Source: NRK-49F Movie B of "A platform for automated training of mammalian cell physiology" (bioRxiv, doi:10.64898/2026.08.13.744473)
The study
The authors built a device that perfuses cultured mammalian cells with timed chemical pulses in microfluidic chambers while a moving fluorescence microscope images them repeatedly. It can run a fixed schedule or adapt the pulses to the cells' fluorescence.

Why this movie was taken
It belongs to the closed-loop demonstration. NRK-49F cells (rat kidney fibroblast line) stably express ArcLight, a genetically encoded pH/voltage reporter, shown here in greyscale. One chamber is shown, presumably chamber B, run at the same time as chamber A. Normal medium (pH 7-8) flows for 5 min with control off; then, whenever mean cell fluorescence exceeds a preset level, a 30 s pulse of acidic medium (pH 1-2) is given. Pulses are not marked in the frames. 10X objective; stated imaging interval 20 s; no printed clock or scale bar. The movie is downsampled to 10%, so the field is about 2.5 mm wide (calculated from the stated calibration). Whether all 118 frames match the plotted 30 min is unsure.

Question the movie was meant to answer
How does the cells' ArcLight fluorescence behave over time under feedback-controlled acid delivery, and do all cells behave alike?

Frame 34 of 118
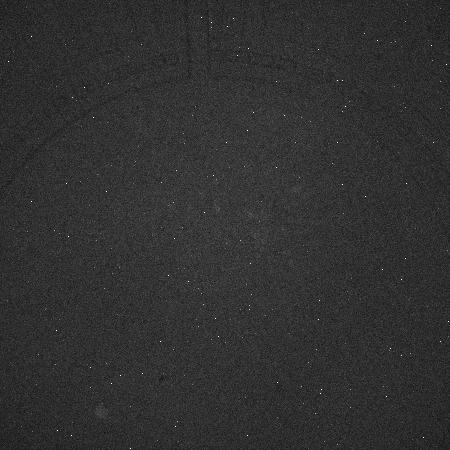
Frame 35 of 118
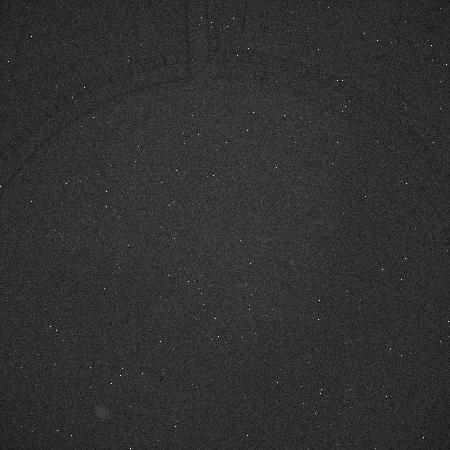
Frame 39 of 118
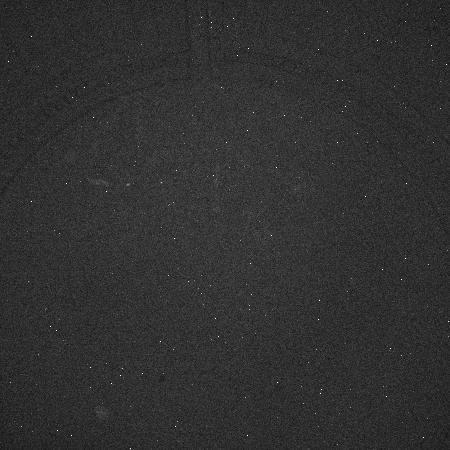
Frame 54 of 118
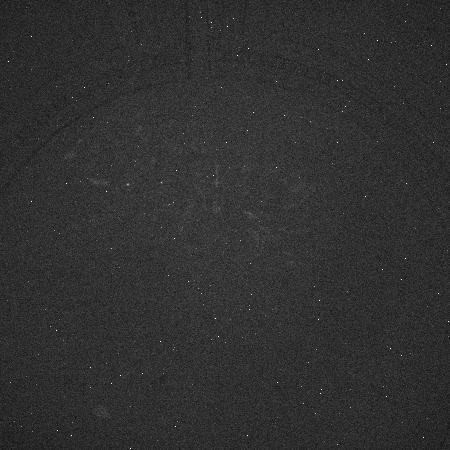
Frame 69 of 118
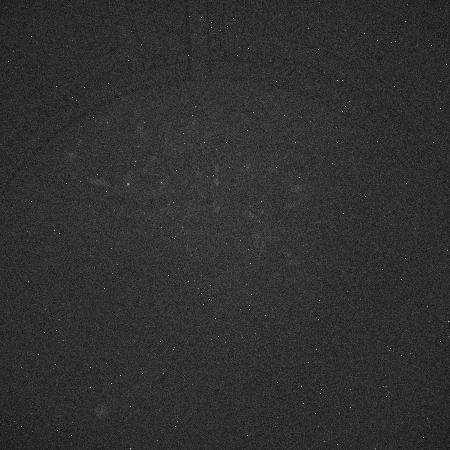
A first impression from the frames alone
Cells recover fully from one acid quench, then lose their signal for good in the next, while close neighbours return. Seen: these patches are back to full ArcLight signal by frames 29-31. They go dark at the front of the second quench and are still missing in every later frame, while cells just further in return. Known: a living cell should export an acid load within minutes, and neutral medium should unquench an intact reporter. Inferred: they detached, ruptured or lost reporter. The loss is all-or-none and local, so a single cell survived one exposure and not the next. Accumulated injury and a stronger second dose at the opening would both produce this. It also matters for the feedback, because lost cells lower the mean that the controller reads.

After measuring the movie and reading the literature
Some acid-pulsed cells go dark for good
Five of 38 fibroblast patches in one chamber regained their glow after one acid pulse but lost it for good in the next; the paper already plots such cells and calls them dead, and the movie adds that acid struck opposite sides of the chamber in the two pulses.

First, what could not be tested: no dead-cell dye, brightfield or acid tracer exists, so death, rupture and dose are all inferred.

ArcLight dims in acid and should brighten once a fibroblast clears its acid load. The first reader saw a corner group do this once and not again. The pixels confirm it for 5 of 38 regions. They stood at 0.90-1.02 of baseline before the second quench, fell to 0.15 in one frame (33), and stayed at 0.04-0.20 to frame 118 without an upward trend. Drift is under a pixel and the nearby wall stays sharp. Close neighbours returned, but two bordering regions lost about half their signal, so the loss is not strictly all-or-none.

Why these regions? Among the 32 survivors, pulse 1 hit the right side harder and pulse 2 the left (early level against x: r=-0.62, then +0.77; still +0.72 after allowing for incomplete recovery). The two maps are anticorrelated (r=-0.38), while C and D repeat theirs (0.82, 0.44). Survivors nearest the lost cluster had the larger second deficit. Losses came from 5 of 21 fully recovered regions and 0 of 17 others. This favours a stronger local second dose.

The evidence against is real. The lost regions were quenched as deeply as others in pulse 1; they only recovered sooner, and against near neighbours that is p=0.064. Two other comparisons of the pulses, full-window level and timing, were not significant. A manual acid pulse preceded the movie, so the fatal pulse was probably the third exposure and accumulated injury remains open.

The reversal might come from the two acid reservoirs per chamber, chosen by the partner's state: A and B pulsed together, then B alone. But chamber A should have switched too, and its maps all correlate positively. I leave this as a lead.

The strict pattern recurs in only 1 of 3 other movies (C, 1 of 17 regions). Movie A shows 3 of 29 lasting losses, two at its first pulse; D shows none. The cluster is a single event.

The paper already has the main result. Fig. 9's legend says several cells died and pulled the mean below setpoint; Fig. 10 chamber B plots about five traces that fall at the second pulse and stay down; the text names them. What I did not find there is where the lost cells lie, and the reversed gradient. That is a modest point about delivery. No closer paper turned up.

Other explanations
1. Accumulated injury as main cause (0.3; some share likely). For: a manual 30 s acid pulse came before the movie, so this was probably the third exposure; the lost regions were quenched as deeply as others in pulse 1. Against: losses were 5 of 21 fully recovered and 0 of 17 incompletely recovered regions; the right side, slowest to recover from pulse 1, survived. The needed test, single versus double pulses of equal dose, cannot be run.
2. Detachment versus rupture in place: cannot be told; signal goes in one frame and no new bright object appears.
3. Living cells still acidified, or reporter denatured (0.05): no upward trend in frames 41-118 while neighbours return.
4. More sensitive cells that happen to adjoin, or one large cell counted as several regions (0.1): region identity is not resolved at 10% size; Fig. 10 also shows about five traces.
5. Focus, tilt, drift or bleaching (0.01): checks.

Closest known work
Nearest: the source preprint 10.64898/2026.08.13.744473 (opened): same cells and event, called death. Left as new: the place of the losses and the reversed quench gradient in chamber B.
PMC4242678, ArcLight mechanism (opened in passages): super ecliptic pHluorin pKa about 7.1 explains acid quenching; the passages have no cell death or repeated acid.
PMC7489504, repeated pH 4.5 on oesophageal myofibroblasts (opened in passages): repeated but much milder acid, paracrine readout.
PMC6345847, single-cell death times from fluorescence traces (abstract only): similar readout, different insult.
PMC12839026, simulated uneven exposure in perfused chambers (abstract only): no acid or reporter.

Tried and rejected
Focus, tilt, drift and bleaching. A displaced bright cell: none. My own earlier claim that the lost cells had the milder first quench: withdrawn, since early depth is the same and only recovery was shorter. The drop correlation of a check: replaced, because incomplete recovery biases it. Reservoir switch as a general rule: chamber A does not show a reversal. Splitting local dose from prior injury: not possible with two pulses in one chamber.

